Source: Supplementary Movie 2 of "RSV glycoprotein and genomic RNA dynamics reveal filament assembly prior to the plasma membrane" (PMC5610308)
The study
The authors use a fluorescent lectin, soybean agglutinin (SBA), as a live label for the RSV attachment glycoprotein G, and follow this viral protein in infected cells by spinning disk confocal microscopy. RSV particles can be spherical or filamentous.

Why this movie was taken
It is the slow, long-term counterpart to a fast movie of the same label. Vero (green monkey kidney) cells were infected with RSV strain A2 at a multiplicity of infection of 1. At 12 h after infection, SBA conjugated to Alexa Fluor 488 was added to the live cells, and 1 h was allowed for it to internalize before imaging. Green is SBA-488, marking RSV G; no other channel is shown and no drug is mentioned. Single panel, 50 frames, one image every 10 min; the text gives 12 h of imaging, but 50 frames at this interval cover only about 8 h. The stated 2 frames/s is probably playback speed. No clock or scale bar is visible in the frames supplied.

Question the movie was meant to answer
How do the shape, position and persistence of SBA-labelled structures in infected cells change over hours?

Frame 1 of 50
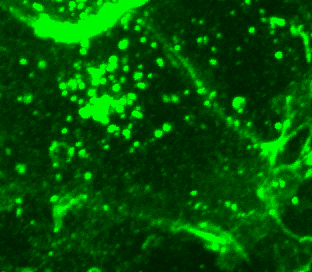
The system is a Vero cell layer infected with RSV about 13 h earlier. RSV G is a heavily O-glycosylated membrane protein made through the ER and Golgi and delivered to the cell surface. SBA binds terminal GalNAc on such glycans and should not cross an intact membrane, so it tags G exposed at the surface, and labelled structures inside the cell should contain endocytosed G. The movie asks where this pool goes over hours: to lysosomes, back to the surface, or into spherical or filamentous virus particles.

At the start, G already appears to occupy both compartments. Many discrete puncta lie across the cell bodies, and dozens crowd into a dense cluster, probably endosomes gathered near the nucleus, although no nuclear or endosomal marker confirms this. One hollow ring beside the cluster could be a large vesicle labelled at its membrane. Surface G probably accounts for the faint lines along cell margins and the branched strands where cells meet; these strands could be membrane folds, retraction fibres or bundled viral filaments. The intense band along one cell edge is saturated, hiding its structure.

SBA can also bind host GalNAc glycoproteins, and a single frame cannot separate virions from vesicles or show movement.

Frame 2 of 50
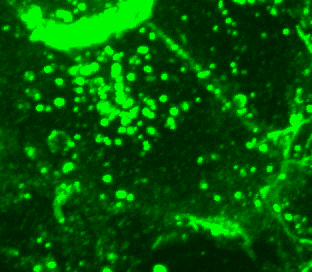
The G-carrying puncta behave as a mobile vesicle pool while the G along cell margins stays largely in place. Within 10 min the dense cluster loosens: its most compact mass gives way to shorter clumps and a beaded column, with separate puncta around it. Most of these cannot be matched one to one with the earlier puncta. This fits endosomes carried in both directions along microtubules, which in other cells can cross many micrometres in far less than 10 min, though slight cell movement or focus drift could contribute. The column could be vesicles lined up or fused, and its shape alone is not evidence of filamentous virus.

By contrast, the hollow ring keeps its size and nearly its place, as expected of a large, slow compartment. The marginal line and the branched strands between cells also persist, but the strands' junction has changed shape, so these membranes or viral bundles are being remodelled rather than fixed.

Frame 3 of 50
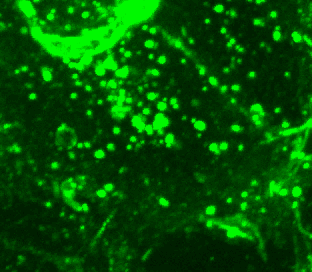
The G-bearing membranes are reorganizing at the cell edge as well as inside the cell. The saturated band has thinned into a crescent with dark gaps, and separate puncta now show in the cell area it borders. A thick fold or ruffle of G-rich membrane has probably flattened or drawn in, although a slight focus change could contribute. Several bright clumps now touch the crescent, but one frame cannot tell whether they are leaving it, joining it or simply overlapping it.

Inside, the beaded column has broken up into a short remnant, larger rounded clumps and scattered puncta. That favours loosely grouped vesicles over a stable filament.

The hollow ring persists but has moved slightly, while the marginal patch and strands have shifted farther. Such uneven displacement suggests cells moving or stretching, so G along the margins is less stationary than I said. A thin, straight, labelled rod now lies away from the cluster. It could be a viral filament or a membrane fibre.

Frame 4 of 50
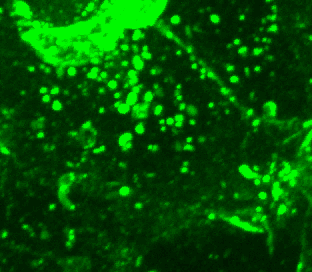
The crescent at the cell edge spreads again into a broad, mottled, G-rich sheet, so its earlier thinning was not a steady retraction. The cell is probably folding and unfolding a ruffle, though a shift in focus could also change its width.

Inside, the hollow ring and a mottled patch in the cluster move the same way by a similar distance, while the curved structure below the ring stays nearly in place. This suggests that part of the cytoplasm, or a whole cell, is moving past its neighbour. I called the ring slow, but it may simply travel with its surroundings. Its outline is now less complete. The puncta again regroup, with larger clumps side by side, but fusion cannot be told from crowding.

The beaded line between cells now runs farther, probably a margin brought into the focal plane. The thin rod has gone from its former place, so it has either moved, left focus or disassembled, and its identity as a viral filament remains untested.

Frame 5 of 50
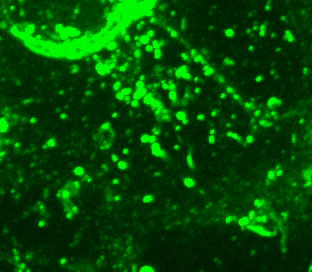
The G-carrying compartments continue to travel as a group. The hollow ring and the mottled patch again shift the same way by similar distances, while the beaded line between cells stays nearly in place, so both are now closer to it. If that line is their own cell's border, this favours movement of the cytoplasm within the cell over the whole-cell sliding I suggested. The ring keeps a bright spot on its rim and its outline is clearer again, as expected of one lasting vacuole-like compartment that passes through the focal plane. An elongated clump now abuts the mottled patch, but docking, fusion and overlap look alike here.

The saturated sheet at the cell edge narrows again to a compact band, fitting reversible folding or refocusing rather than steady loss of G. The branched strands largely fade, probably by leaving focus. Two short rods appear among the puncta; they could be viral filaments, endosomal tubules or vesicles in rows.

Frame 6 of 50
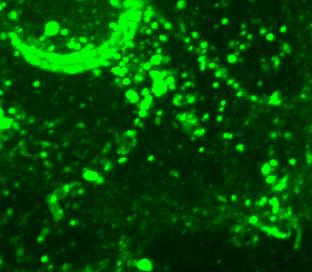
The cell's G-carrying compartments keep moving together, now with clearer shear against their neighbours. The hollow ring and the mottled patch again travel the same way by similar distances. The curved structure, now a continuous arc, moves the opposite way, and the beaded line between cells shifts much less. Stage drift cannot produce opposed motion; neighbouring cells sliding past each other, or cytoplasm flowing within one, could. The ring keeps its bright rim spot but its outline is patchier, so it may be deforming or tilting through focus.

The G-rich crescent moves outward as a unit, its interior more streaked than before, as expected of a margin that advances while refolding. Large rounded clumps now lie inside its curve and in the central cluster, though clustering and fusion still look alike.

Both short rods have gone from their former places. By contrast, a thicker rod and thin strand at the cell junction shift together and keep their arrangement, fitting attachment to a moving margin as membrane folds or bundled viral filaments.

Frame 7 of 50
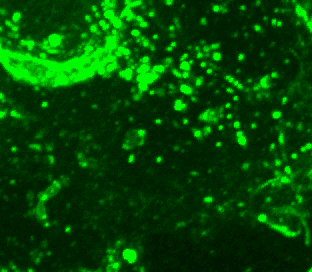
The cell keeps pushing and unfolding its G-rich margin. The crescent advances outward again and opens into two bright borders around a dimmer, mottled interior, as a flattening fold or the two edges of a thin lamella would look; uneven stacking of membrane, rather than local loss of G, probably explains the dimmer centre. The large round body inside its curve moves in much the same direction, so the cell contents seem to advance with the edge.

Deeper in, the shear continues, but the mottled patch now travels more than twice as far as the hollow ring. They are therefore not one rigid block as I implied, and flow or transport must differ between them. The arc moves the other way and straightens, suggesting a pliable compartment or fold.

At the junction, the thick rod and thin strand again shift together intact, supporting attachment to a moving margin. A thin, curved fibre ending at a bright punctum appears nearby; it could be a viral filament or a retraction fibre.

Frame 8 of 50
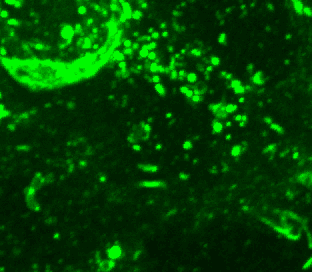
The cell's G-carrying vesicles disperse while opposed flow continues beside them. The largest clump in the cluster gives way to separate round bodies and short chains, so most of it was probably crowded vesicles rather than one fused compartment.

The hollow ring, the punctum beneath it and the mottled patch travel in broadly the same direction, with less disparity than last time. The arc and the large body beyond it move the opposite way, and the arc curls again, consistent with a flexible membrane compartment or fold.

Two parallel, smooth rods appear between these opposed streams, aligned roughly with the motion. They could be viral filaments, stretched endosomal tubules or vesicles smeared by fast movement; persistence would help decide.

The G-rich crescent changes little at its outer edge but partly fills in, while the round body inside its curve moves away from that edge, so I was wrong to suggest that contents and margin simply advance together. The junction's rod and strand persist, but the nearby curved fibre is no longer visible.

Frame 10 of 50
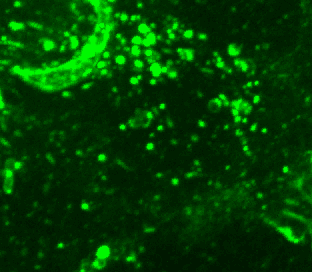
The cell's G-carrying vesicles separate into two groups: large rounded bodies gather beside the crescent, while the mottled patch and its neighbours move away from it, leaving a gap and a short trailing chain of puncta. Uneven microtubule transport could separate them, though membrane stretching or cell movement could help.

The hollow ring moves toward the crescent-side cluster, and the punctum once beneath it swings to its side. My picture of two opposed streams was therefore too simple. The arc moves away from the ring and straightens into two dim lobes joined at a bright spot. A smaller ring with bright spots on its rim now abuts the patch, probably another large endosome with G-rich domains or attached vesicles.

Both parallel rods are gone within 10 min, favouring mobile or transient structures without excluding viral filaments. The crescent tightens, whereas the junction's thick rod persists, consistent with anchorage to the margin.

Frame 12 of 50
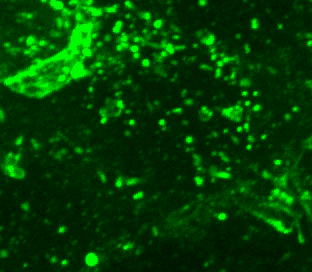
The cell's G-carrying vesicle cluster beside the crescent breaks up: most of the large rounded bodies give way to smaller scattered puncta, so crowding explains them better than lasting fusion. A few large bodies now abut the crescent, one forming a saturated knob, but delivery to this membrane and overlap with it look alike. A thin strand joining clumps in the cluster persists for at least 10 min, through changes at both ends; an endosomal tubule or a viral filament would fit.

The crescent, hollow ring, mottled patch and junction rod all shift in broadly one direction, so drift or whole-layer movement may contribute. The ring, however, travels farthest, and the two-lobed arc instead moves toward it while bending, so local motion remains. The patch moves only about half as far as the crescent, so the gap between them does not close. The smaller ring stays separate from the patch, so their contact was not fusion.

At the junction, the rod persists beside a new cluster of short clumps and a tipped strand, probably G-rich membrane or filaments entering focus.

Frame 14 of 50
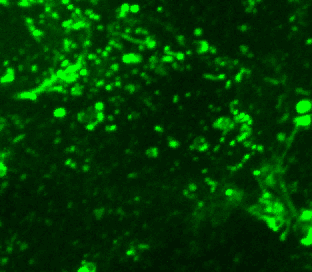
The cell dismantles its G-rich margin within about 20 min. The broad crescent first loses its saturated knob while large bodies lie just outside its rim, then collapses to a narrow band with a mottled knot. The fold has probably closed or retracted, and some membrane may have been internalized in large vesicles, though the bodies cannot be matched to the knob. Nearby vesicles stay sharp, so a field-wide focus change is unlikely, but local tilting is not excluded.

The hollow ring moves sideways and keeps bright bodies on its rim. The smaller ring separates from the mottled patch, mostly in the second 10 min, while puncta gather into beaded chains beside the patch.

The thin strand among the vesicles has now lasted at least 30 min, bending while keeping a bright clump, so not every elongated structure is fleeting. At the junction the rod folds into a compact tangle, and two large saturated bodies appear on a strand leading from it; the rod was more pliable than I implied.

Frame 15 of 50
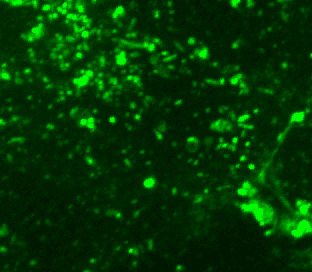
The cell completes the loss of its G-rich band: within 10 min the long strip and its arm disappear, leaving one compact, saturated clump near the former knot. Neighbouring vesicles remain sharp, so general defocus is unlikely. The membrane probably retracted, with some perhaps internalized, though the clump could be either a surface remnant or crowded vesicles. Puncta now occupy both sides of the band's former path, so it may have been a fold or cell-cell contact rather than the free edge I assumed.

The bodies on the hollow ring's rim gather into a tight group, still resolvable and so not clearly fused. The smaller ring shows a clear hollow lumen with a bright cap, as an endosome with a G-rich domain would.

The strand among the vesicles has now lasted at least 40 min with its end clump, and a short rod nearby persists too, making them better candidates for filaments or stable tubules. Of two saturated bodies on the junction strand, one remains; merging and departure look alike.

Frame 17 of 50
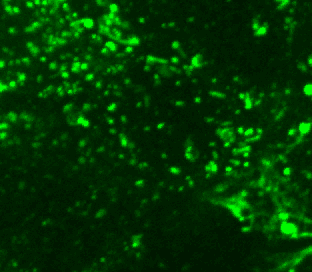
The cells now remodel the G-rich junction into an open network. The compact mass shrinks in the first 10 min, then by the second has become a tapered, web-like sheet with a dark opening, while the smooth strand leading to the saturated body gives way to a diffuse mesh with puncta. The membrane has probably unfolded and spread, with some G taken up into vesicles, though tilting through focus could contribute. A streaked bundle sharpens beyond the junction; membrane folds, retraction fibres or bundled viral filaments would all fit.

The smaller ring's bright cap shifts to its side, so the endosome has probably turned or its G-rich domain or an attached vesicle has moved around it. The large clumps among the crowded vesicles largely disperse, again favouring clustering over fusion. They include the compact remnant of the former G-rich band, still saturated at 10 min but reduced to scattered puncta by 20 min.

The long strand has now lasted at least 60 min, moving and curving without losing its end clump. A short straight rod farther off also persists through this interval. Both therefore appear stable and flexible or mobile, but persistence alone cannot separate viral filaments from tubules.

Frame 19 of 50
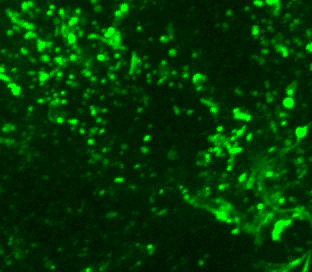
The cells keep remodelling the G-rich junction, and the change is not a steady opening. Within 10 min the mesh draws into a smooth, curved band leading from the persistent saturated body, and a small fan-shaped sheet with a straight rim appears. By the second 10 min the band has spread into mesh again, while the tapered sheet has gained a long, beaded tail. Ruffling or pulling between neighbouring cells could do this. The large rounded body there elongates, then bends into a bar, so it is probably folded membrane or packed vesicles rather than one rigid vesicle.

Deeper in, the hollow ring moves sideways while its tight pair of bright bodies separates: one stays at the rim and the other is left outside, confirming that they had not fused. A new elongated, saturated body comes in from outside the imaged area beside the crowded vesicles, so large G-rich bodies are still present after the band has gone.

The long strand has probably now lasted about 80 min: a strand of similar length and tilt lies close to its previous place at each step, although bright clumps gather over it in a fan and hide part of it. The short rod farther off also lasts, now tilted with a bright end, still fitting a filament or a tubule.

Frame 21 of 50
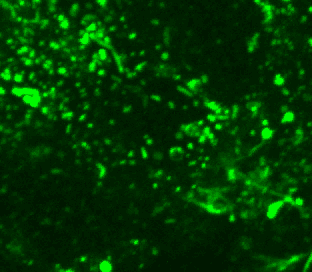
The cells pull the G-rich junction from a loose mesh into a few strands that look taut. Within 10 min the mesh becomes diffuse branches meeting at a hub, and the strand to the persistent saturated body sharpens. By 20 min the body, strand and hub have shifted together, much as the mottled patch and smaller ring have, while the streaked bundle beyond barely moves. Tension at a moving cell margin could explain this better than stage drift. The bent bar straightens, then becomes a club tethered to a strand, and the tapered sheet loses its beaded tail and opens into a loop, as folded, pliable membrane would.

The smaller ring separates from the patch and its cap shifts from side to top, again fitting rotation or a mobile G-rich domain. The hollow ring is still faintly visible at 10 min with a bright body on its rim; by 20 min a large, saturated, folded body lies beside its place and the ring cannot be resolved.

Among the vesicles, the long strand and the short rod lie apart at 10 min, the rod standing just beyond the strand's end. By 20 min one longer, bent strand runs from the clumps through the places of both, and no separate rod remains. The two have probably come end to end or overlapped, so the greater length need not mean that a filament grew.

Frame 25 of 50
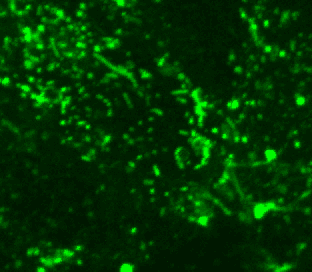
The cell breaks up the large, saturated, folded body that recently appeared beside the crowded vesicles. It first separates into rounded bodies, then by 40 min gives way to branched chains of smaller puncta. Clustered vesicles dispersing, or folded surface membrane being internalized in pieces, would both fit. Next to it, from 20 min, a hollow outline edged by puncta becomes visible; its size and place fit the hollow ring last seen shortly before this interval, though the gap leaves that identity uncertain.

At the junction, the diffuse mesh condenses over about 20 min into two strands, which by the end meet at a hub in a V, tethering the saturated body and the club. Tension between moving margins could gather membrane this way. The looped sheet meanwhile loses its rim, leaving a mottled patch with one knob, so G-rich membrane is tightening in one place and crumpling or fragmenting nearby.

Puncta beside the mottled patch align into a chain, then curve into an arc, showing how vesicles can mimic a filament. The long strand, however, stays in view throughout, moving and straightening without breaking up. A short rod also persists while rotating. Viral filaments or stable tubules remain possible for both.

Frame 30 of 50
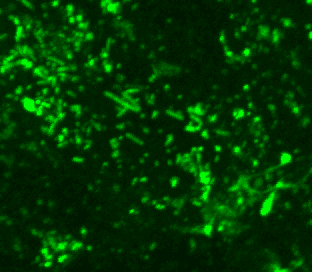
The long G-labelled strand now resolves into a small group of rods. Within 20 min a second rod runs beside it, and over the next 30 min the members cross at changing angles yet stay together, so it was probably several rods overlapping rather than one filament. Straight, separable rods fit viral filaments better than a membrane sheet, though tubules are not excluded. Two separate short rods, one below this group and one near the central column, also last the full 50 min while rotating, and more short rods appear among the crowded vesicles.

In that crowded cluster the hollow outline stays visible for about 40 min, edged by puncta and short rods, until saturated bodies and crowding obscure it. A long-lived vacuole with G-rich membrane or attached particles would fit.

The mottled patch stretches into a column toward the junction by 30 min, then breaks apart again; the smaller ring is lost beside it.

At the junction the V loosens into a web while the club lengthens into a tapered body hanging from its strand. The knob nearby becomes a pointed corner with a thin extension. Both shapes suggest soft, G-rich membrane under pull from moving margins.

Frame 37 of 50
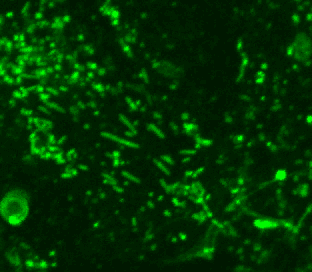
The infected cell now carries more separate, G-labelled rods, the strongest support so far for filamentous particles. Members of the crossed group part over about 50 min, so they were adjacent rather than permanently bundled. The longest stays straight and within about 5% of one length throughout, and by the end several neighbours lie roughly parallel, as stiff filaments confined by membrane or cytoskeleton might. Assembly using internalized G could add rods, but so could entry into focus, and tubules are not excluded.

In the crowded cluster the saturated bodies dwindle and are gone by 50 min. From about 20 min, short rods and puncta again outline a round dark space of much the size of the earlier hollow outline, so this is probably the same vacuole-like compartment seen again rather than a new one, though it was hidden for a time. Elsewhere, an oval outline of puncta narrows to one beaded line.

At the junction the club swings into line with its strand over 30 min and then stays there, fitting a tether under tension. A large ringed body with a bright cap appears only in the last 10 min, too abruptly for gradual growth; a bleb or shed cell fragment drifting in is likelier.

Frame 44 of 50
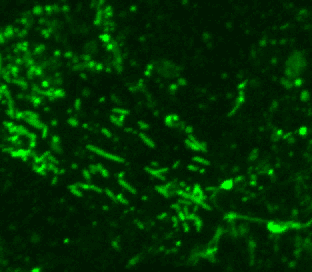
The infected cell keeps its established G-labelled filaments while more rods become distinct beside the junction. The longest rod stays straight and nearly constant in length for the full 70 min as it shifts with several neighbours. Such persistence fits filamentous virions held together at the surface or in a shared compartment better than transient tubules, though it does not exclude stable ones.

Near the junction, the mottled patch and its continuous edge give way within about 40 min to separate and crossing short rods. I treated that patch as vesicles or crumpled membrane, but it probably included overlapping filaments. New assembly there is also possible, but refocusing could reveal existing rods.

In the crowded cluster, puncta and rods first outline a round dark space, which later becomes irregular and bordered by longer segments; a deforming vacuole is likely. Beside it, a few parallel rods draw together into a compact, streaked bundle, so filaments seem able to pack side by side as well as separate.

At the junction, the saturated body moves toward the rods while the club keeps a straight tether, showing continued membrane remodelling. The large ringed body is gone within 10 min, supporting a drifting bleb or fragment.

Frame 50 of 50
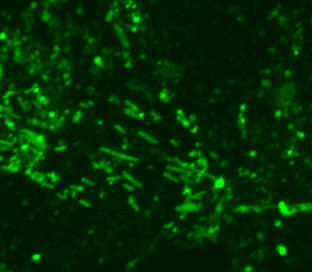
The infected cell ends the recording with G held in a lasting set of filament-like rods, whereas early on its G was mostly in puncta. The longest rod keeps its length over the final 60 min while shifting and tilting slightly, and neighbouring rods stay roughly parallel. This fits stiff filamentous virions, with stable tubules still possible. Endocytosed G could feed such assembly, but without a matrix or budding marker neither that route nor surface exposure is shown.

In the crowded cluster, the compact bundle of parallel rods stays beside the dark space for about 20 min, then moves against it and by the end overlaps it as a dense mesh. The hollow is still visible under the bundle at 50 min, so it is probably being covered or squeezed rather than filled by new filaments. Puncta farther along become dimmer and sparser; refocusing, bleaching or loss of G from vesicles would all fit.

At the junction, the rods and saturated body come into contact over 40 to 50 min. The club's tether stays straight for 50 min, then abruptly becomes beaded as its hub disappears and the club bends, suggesting lost tension or a detached anchor.

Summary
RSV G travels through the secretory pathway to the cell surface, where SBA can bind it and from where some is endocytosed. At the start (about 13 h after infection), labelled G occupied a saturated crescent of probably folded membrane, strands between cells, and many puncta, probably endosomes. Over the first 2 h the puncta repeatedly clustered and dispersed, and several rods vanished within 10 min. The crescent advanced, folded, then collapsed between about 1 h 50 min and 2 h 20 min; its last clump dispersed by 2 h 40 min. The junction between cells shifted repeatedly between mesh and taut strands. A long strand seen from about 1 h 40 min probably lasted beyond 3 h, met a second rod near 3 h 20 min, and resolved by 4 h 50 min into several rods, which separated by 6 h. More rods became distinct until the end (8 h 10 min), when many lay roughly parallel, and the longest had kept its length for about 4 h. Labelled G thus shifted from mainly puncta and margins towards lasting filament-like structures, while many puncta remained.

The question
The movie answers it partly. Shape changes from mainly rounded puncta and membrane sheets (frames 1 to 6), through mixed puncta and a few rods (frames 11 to 25), to many straight rods (frames 30 to 50); in the central area elongated objects more than double while round ones fall by about a third. Position changes as the puncta regroup, the crescent disappears (frames 12 to 15) and rods accumulate across the cell area and beside the junction. Persistence differs: clusters reorganize within 10 to 20 min, whereas the longest rod lasts from frame 26 to 50. The movie cannot show that puncta become rods, because single puncta cannot be followed at 10 min intervals, focus may vary, overall signal falls by about half, and no marker separates virions, tubules, surface G and internal G.

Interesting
First, many late rods share an orientation (frame 50). The cytoskeleton or cell polarity might align filaments; the alignment is clear, the cause a guess. In the study's fast movies, labelled G moves and changes shape within seconds but is almost still with nocodazole, whereas surface filaments in HEp-2 cells still form without intact actin or microtubules (PMC3396619). Depolymerizing each after rods form would test whether alignment, rather than assembly, needs them.

Second, rods and puncta outline a round dark space in the crowded cluster, seen in frames 23 to 29 and again from frame 32 to the end, when a bundle of parallel rods moves over it. It may be the hollow ring of the early frames, which was hidden only around frames 21 and 22. Filaments might gather on or in a lasting vacuole, or line a surface pocket. My confidence is low, since the outline is lost at times. Z-stacks with a membrane marker, a membrane-impermeant quencher of Alexa 488 and correlative electron microscopy would distinguish these.

Third, the G-rich crescent collapses within about 30 min (frames 12 to 15), before rods become common. It might supply G for filaments, though the order alone does not show this; my confidence is low. Photoconvertible SBA activated on the crescent would show where its G goes, and blocking endocytosis would test whether uptake is required.

